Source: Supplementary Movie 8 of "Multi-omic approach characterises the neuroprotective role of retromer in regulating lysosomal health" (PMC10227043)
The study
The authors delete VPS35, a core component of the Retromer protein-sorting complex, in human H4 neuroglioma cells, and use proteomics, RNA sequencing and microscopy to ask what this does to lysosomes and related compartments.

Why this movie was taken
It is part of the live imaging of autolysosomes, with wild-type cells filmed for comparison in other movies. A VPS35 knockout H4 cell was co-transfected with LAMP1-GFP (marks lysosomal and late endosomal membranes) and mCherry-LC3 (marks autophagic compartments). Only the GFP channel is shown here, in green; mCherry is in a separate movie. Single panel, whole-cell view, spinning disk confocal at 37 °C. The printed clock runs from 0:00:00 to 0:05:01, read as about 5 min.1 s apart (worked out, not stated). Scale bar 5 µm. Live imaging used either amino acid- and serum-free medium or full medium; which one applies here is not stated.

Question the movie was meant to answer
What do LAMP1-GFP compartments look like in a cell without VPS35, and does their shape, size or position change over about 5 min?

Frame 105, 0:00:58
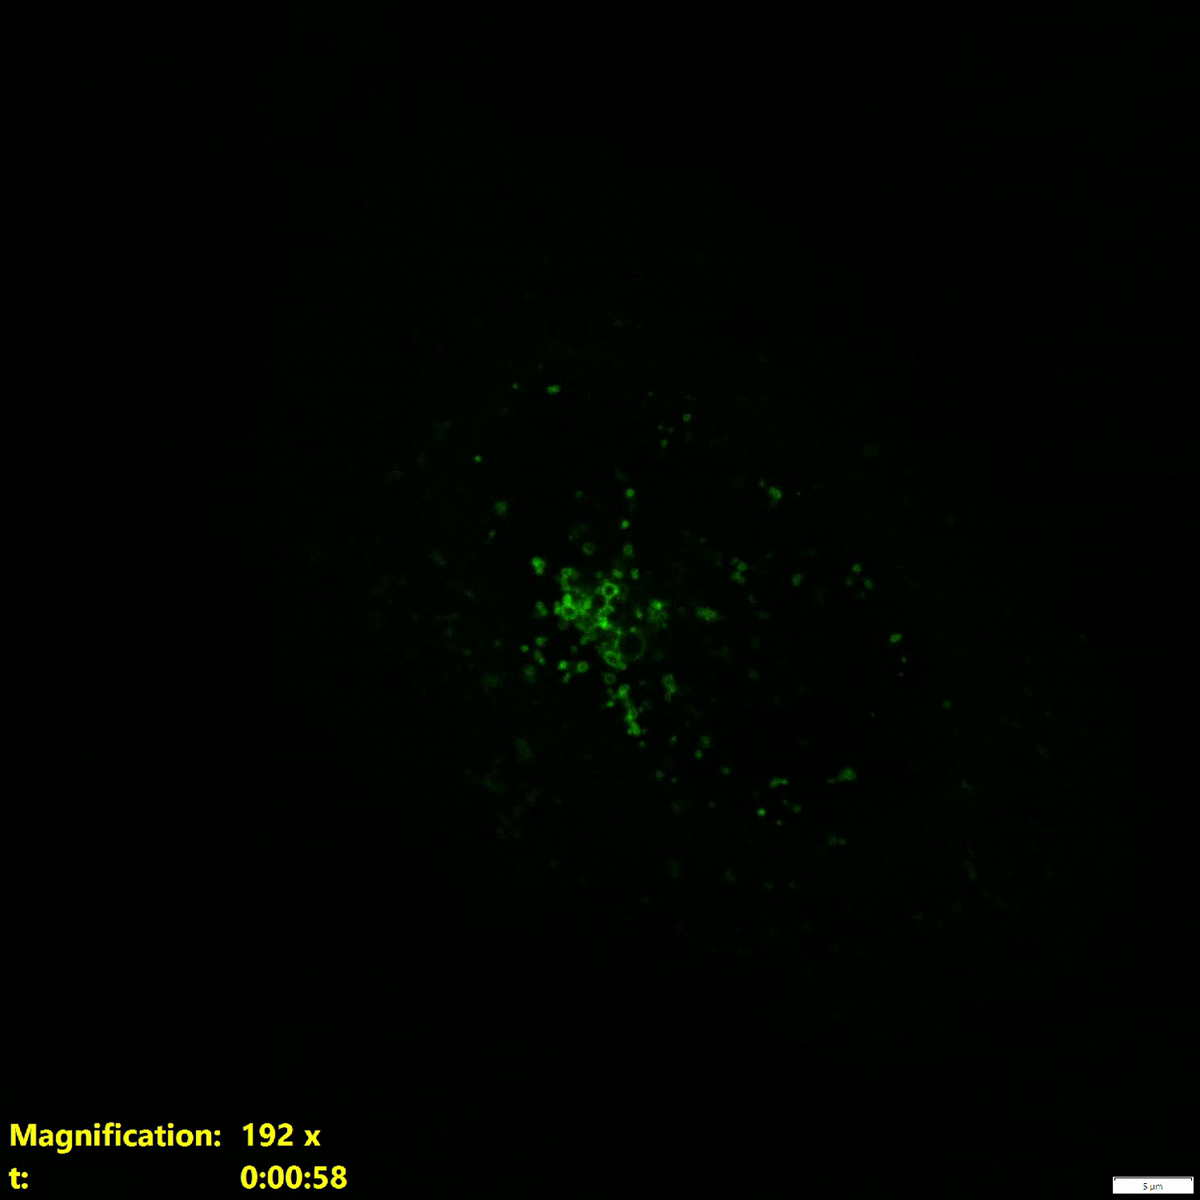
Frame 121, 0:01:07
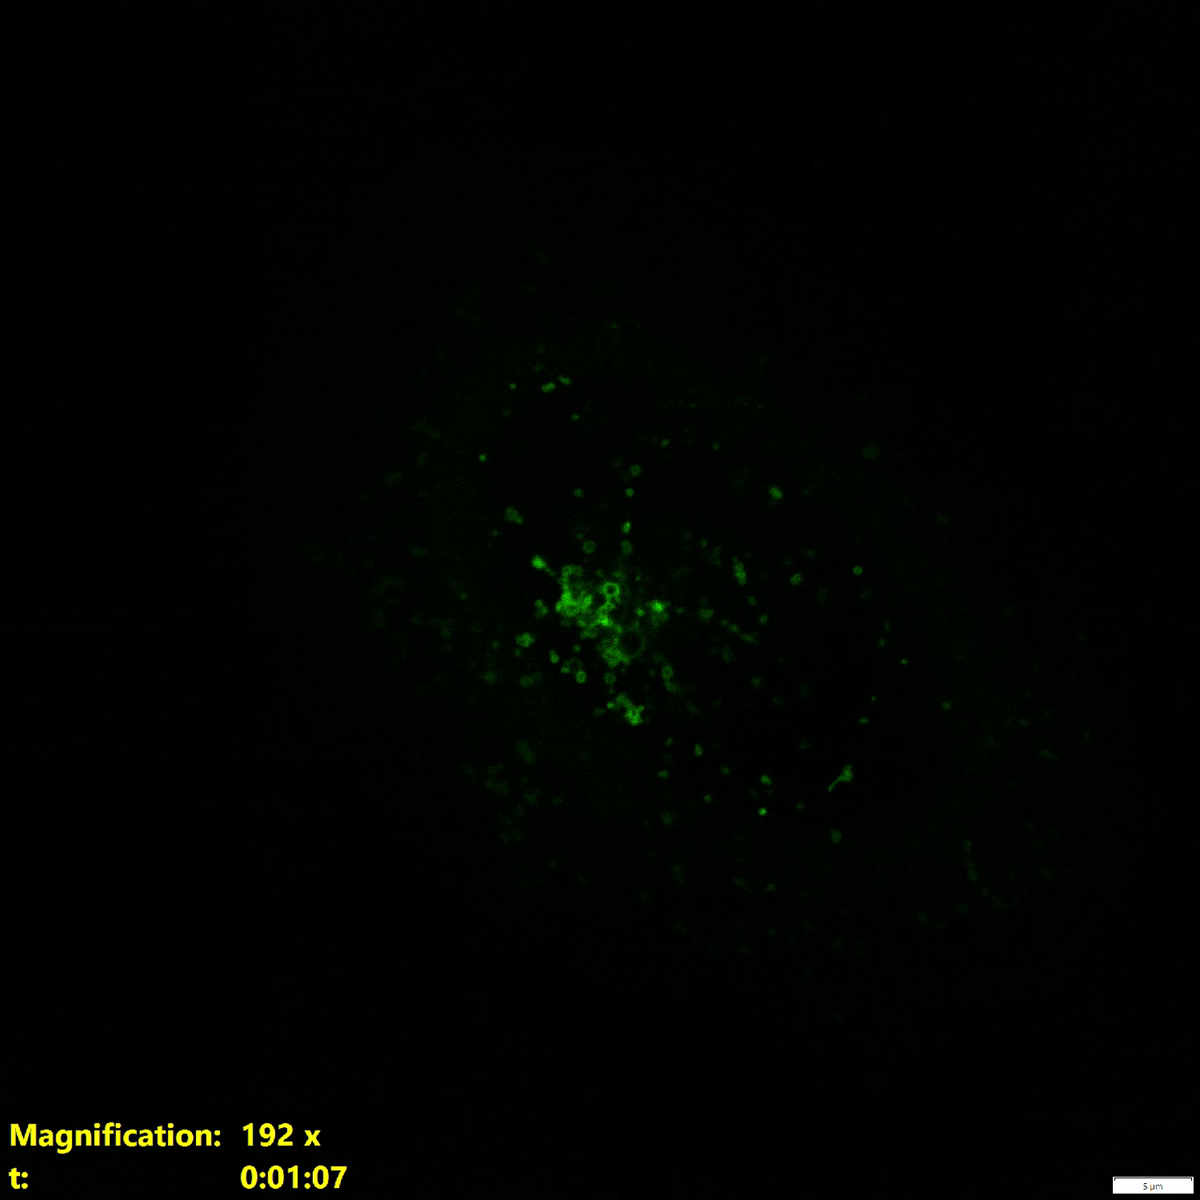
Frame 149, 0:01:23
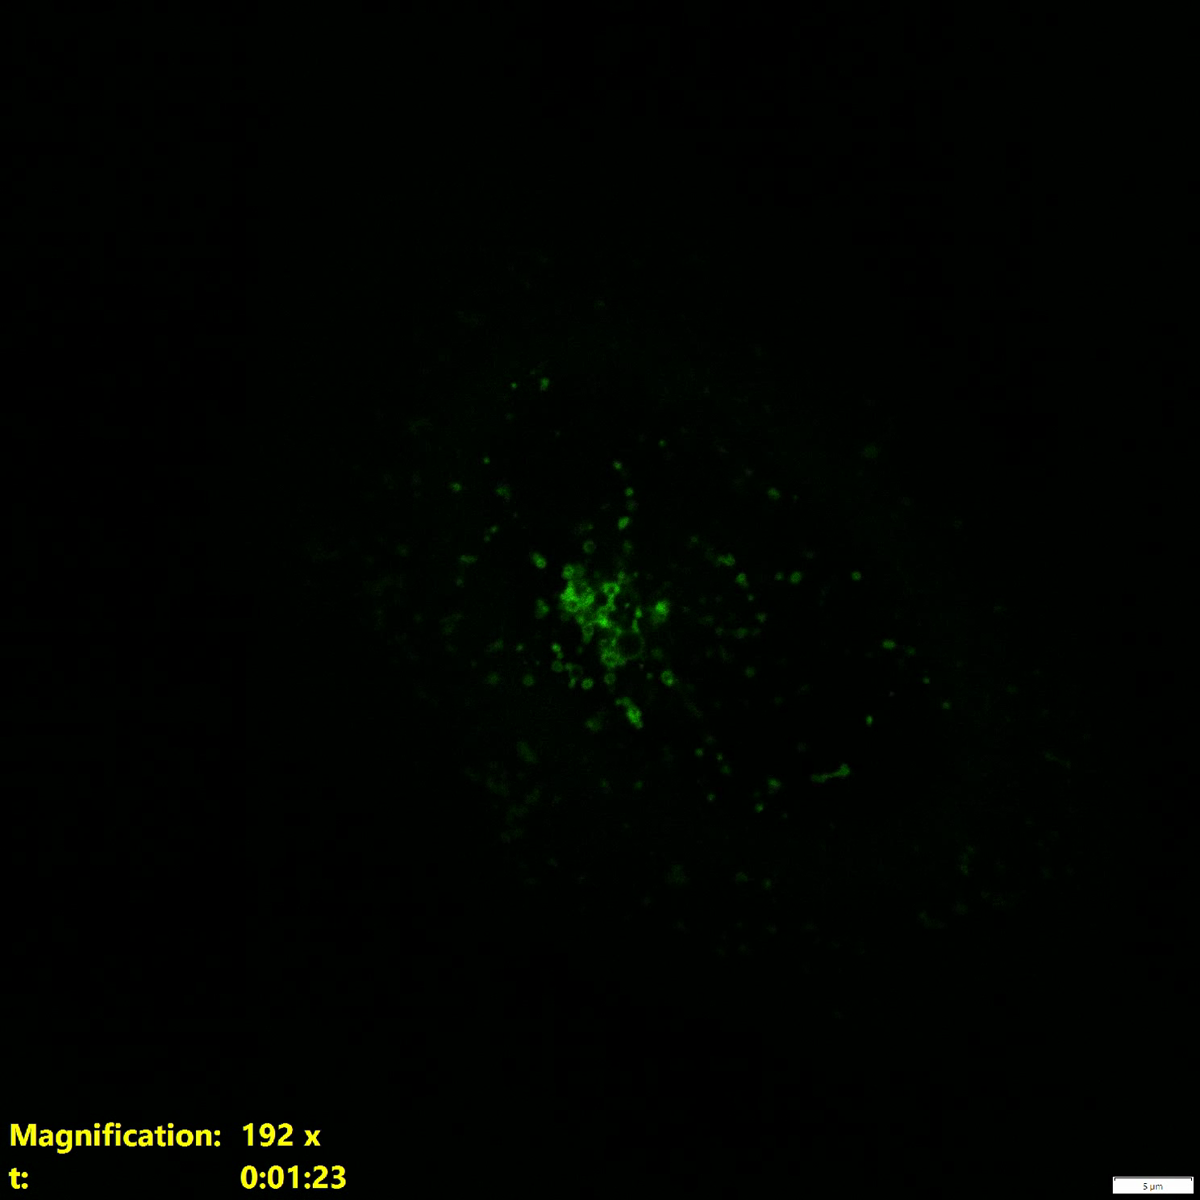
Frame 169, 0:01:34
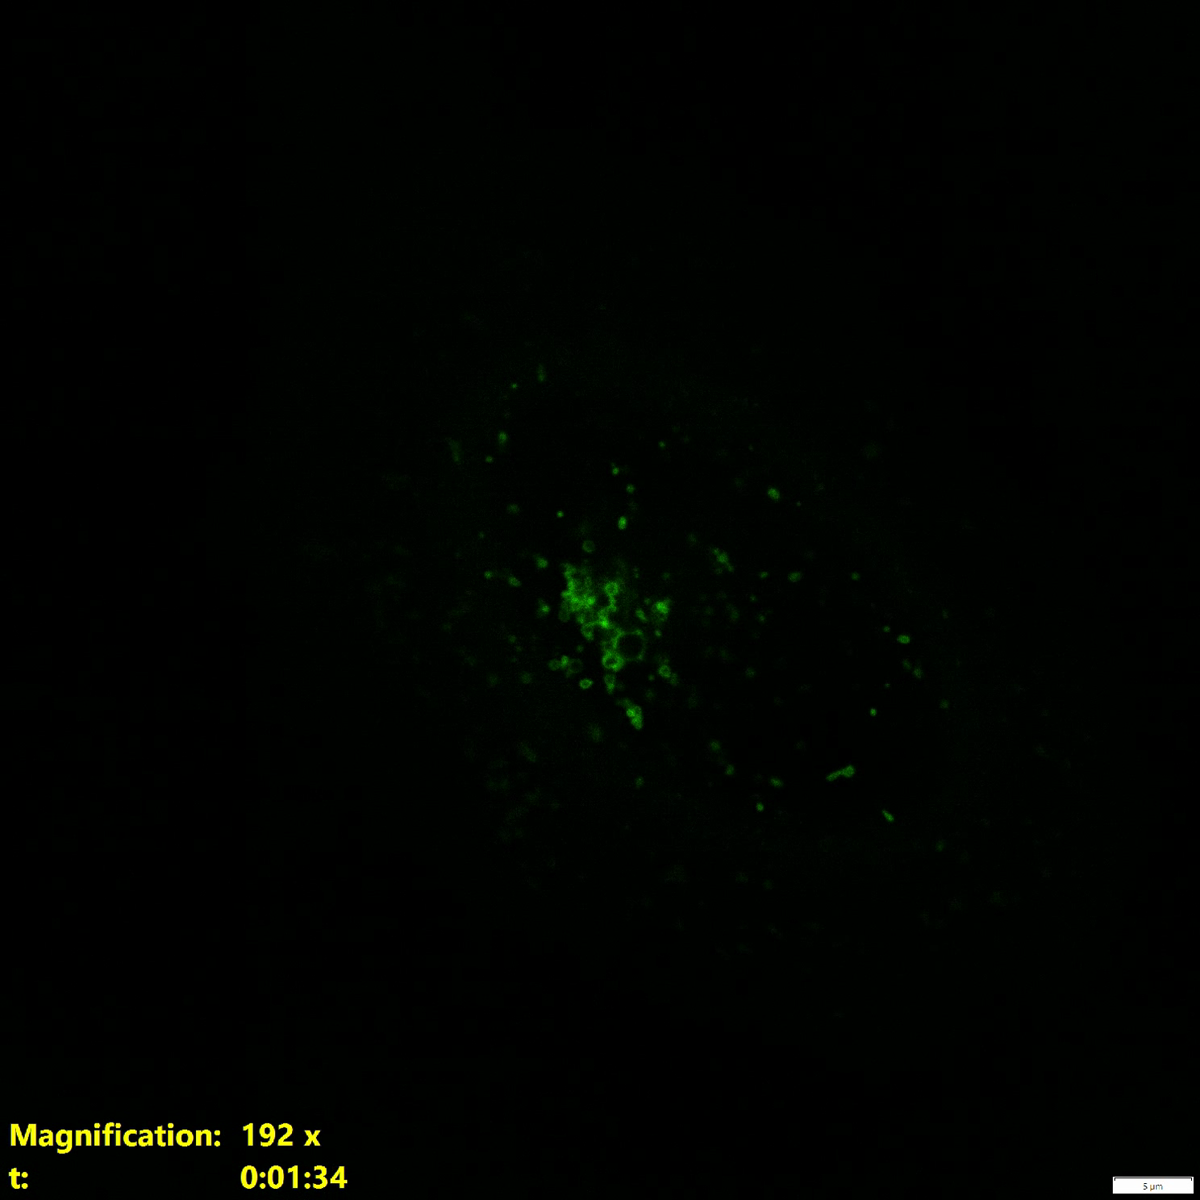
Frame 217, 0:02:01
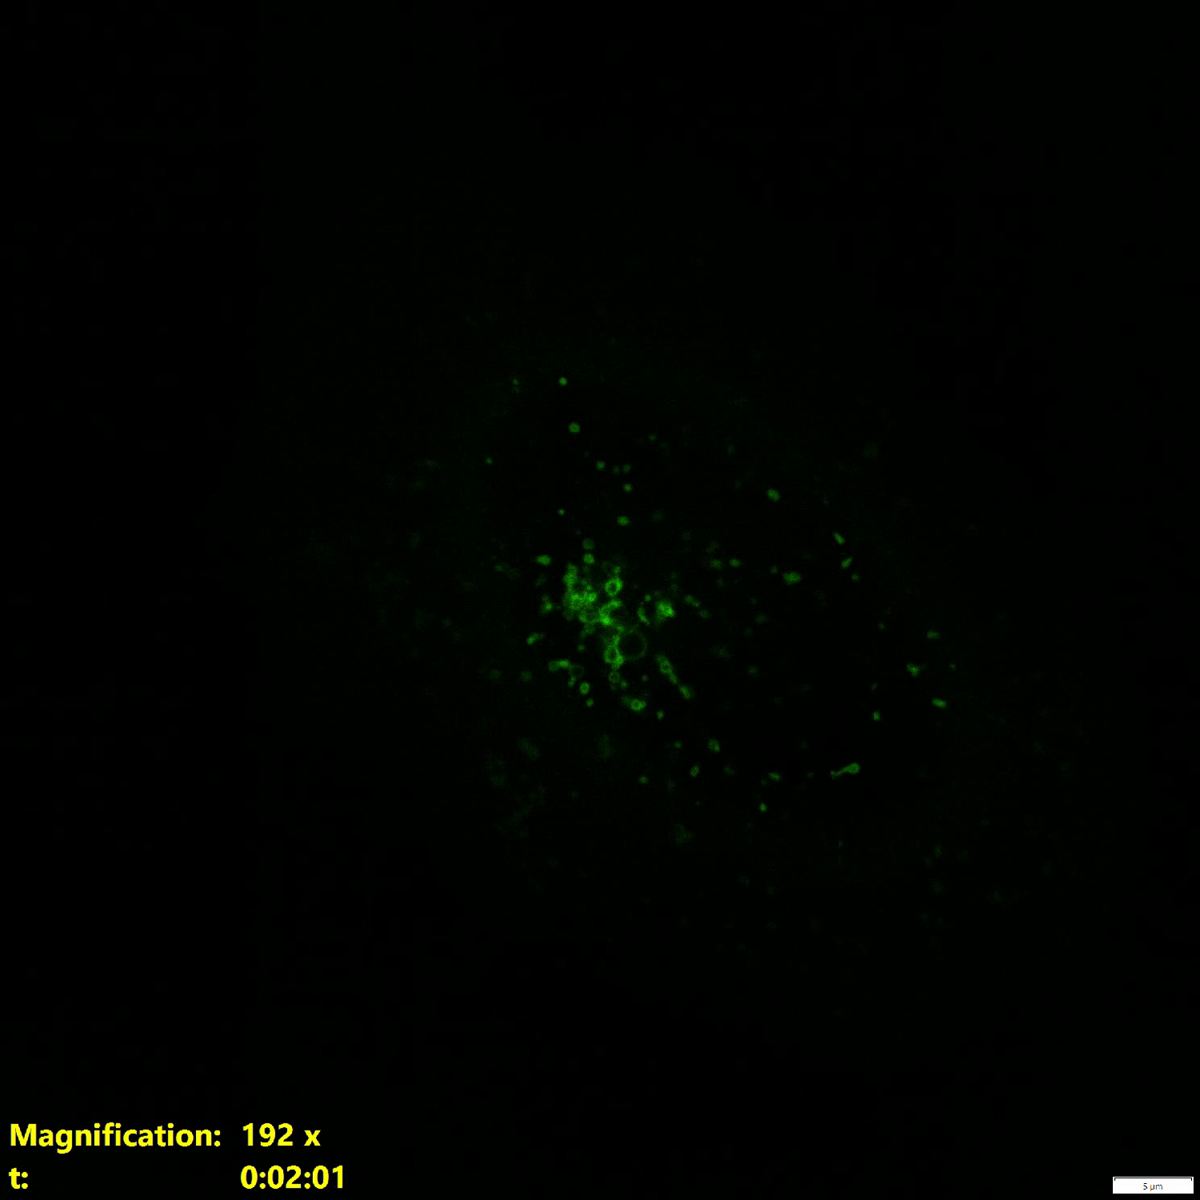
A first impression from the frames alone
One lysosomal tail extends, withdraws and regrows without an obvious released fragment. Seen: from about 0:54 a bulb carries a narrow tail that persists, bends, retracts after 1:30 to little more than a bulb by 1:45, regrows from 1:47, and shortens and lengthens again to about 2:17. Only one punctum of unclear origin appears at its tip (1:50 to 1:58). Established: in lysosome re-formation kinesin-1 helps draw tubules that are then cut. Inference: this may be a stalled or abortive re-formation cycle in which pulling works but scission does not follow. Retraction toward a nearly fixed bulb suggests membrane tension acting against intermittent motor grip.

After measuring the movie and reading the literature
Lysosome tail comes and goes; normal cell too
In one cell lacking VPS35, one lysosome puts out a short tail that shortens, disappears and returns without a piece clearly being released, but a lysosome in the paper's one normal cell that we opened also withdraws and regrows its tail, so this tail alone says nothing firm about the mutation.

What cannot be tested comes first. Whether loss of VPS35 stops the cutting of lysosome tubules needs counts over many cells; this is one tail in one knockout cell, compared with one autolysosome in one wild-type cell. Motors, tension and tilt are unlabelled or unmeasured. A test for tail membrane returning to the bulb could be run, and the knockout tail did not pass it.

The tail is real. Measured from the bulb centre it reaches about 1.5 µm at 1:05, averages 2.1 µm from 1:19 to 1:30, is 0.9 µm by 1:40, is lost at 1:45-1:47, is back at 1.4 µm by 1:48, collapses in one frame at 2:04 and starts again. The bulb carries LC3. The object formed when two dim LAMP1 structures came together at 0:44-0:54.

Three details change the first reading. The tip punctum arrives from the left before the tail regrows; the tail meets it, sits beside it with a dark gap, then shows a tip knob. That looks like an arrival rather than a release, though continuous identity is inferred. The loss at 1:45 removes about a fifth of the local signal for 2-3 s while the bulb also dims, so movement out of the section is likely. After 2:11 the whole object fades while a reference spot stays bright. Even in the clearest shortening, at 1:30-1:40, the tail loses about 2,460 units and the bulb gains about 415, so recoil is not proven and unseen release is not excluded.

The first reader's refuting test was retraction and regrowth in wild type. In Movie 2 the main tail shortens at three examined times and regrows, to about 4.5 µm at frame 305. But the match is incomplete: the wild-type bulb area brightens after two of three shortenings, unlike the knockout bulb, and a second wild-type tubule does release a bead at about frame 271. Retraction with regrowth is therefore not a knockout signature; whether release differs cannot be told.

The source paper says knockout events are rarer and less likely to undergo productive scission, shows an abortive carrier elsewhere in this cell, and shows one knockout tubule in fixed cells. This tail is not shown. The nearest opened paper reports persistent tubules that reach toward another LAMP1 compartment and spring back when VPS34 is inhibited; opposing-motor extension and retraction is also published. I put ordinary tubule dynamics, partly seen through section changes, at about 65% and VPS35-dependent scission failure at about 20%. What remains new is only the detail of one tail.

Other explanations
(a) VPS35-dependent failed scission, about 20%. FOR: the authors report less productive scission in KO; no release seen in 1 of 1 KO tail; 1 visible release in the WT cell. AGAINST: WT also retracts and regrows (3 shortenings); KO tail lost from view before its fate; no rates possible. (b) Out-of-section movement explaining all the length changes, about 10%; about 60% for the 1:45 loss alone, and likely from 2:11. FOR: signal lost and regained without bulb gain; object vanishes at 248-249. AGAINST: bulb and tail both sharp during the 1:30-1:40 shortening. (c) Tail as a docking or fusion arm, about 5% for true merger. FOR: spot arrives first, tail meets it, knob forms. AGAINST: area signal drops when the knob goes (11,419 to 10,446), fitting departure or defocus. (d) Unseen release of tail membrane during the 1:30-1:40 shortening: not excluded, because the bulb does not gain the lost signal. (e) Kinesin-1 pulling against membrane tension: untested; the tail points left/inward (angle is inference).

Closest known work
Nearest, opened: PMC4585463. LAMP1-GFP/mCherry-LC3 tubules; control tubule buds off after about 30 s; under VPS34 inhibition it extends toward another LAMP1 compartment, persists and 'springs back' after about 300 s, read as disrupted scission. Same: markers, persistent tail that withdraws, approach to another LAMP1 body. Differs: drug rather than VPS35 loss; no regrowth described in the passages read. PMC12459091, opened: JIP4 extends and RILPL1/dynein retracts LRRK2-driven tubules on damaged lysosomes; KIF5B knockdown had no effect. PMC10227043 (source), opened. PMC10621996, opened: lysosomes switch between round and tubular. PMC10203878, opened, no matching passage. PMC5412567, not opened, abstract only: failed endosomal tubule fission alters lysosomes. Left as new: only the details of one tail.

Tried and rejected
My earlier statement that WT never shows a visible release was too strong: a bead leaves a second WT tubule at about frame 271. Automatic count of elongated objects: 4 in KO, 0 in WT, rejected because it missed the obvious dim WT tail. Thresholded WT tail length is unreliable before frame ~230; images and kymograph used. LC3 jump at frame ~157: strong fluctuation, may be shaped by compression. First measurement failed for memory. Some frame pairs near-identical (189/190, 191/192) and frame 123 blends two positions, so time resolution is about 0.6-1.1 s. The KO 'tail' signal is total minus a fixed disk and is noisy, even negative at 189-192.

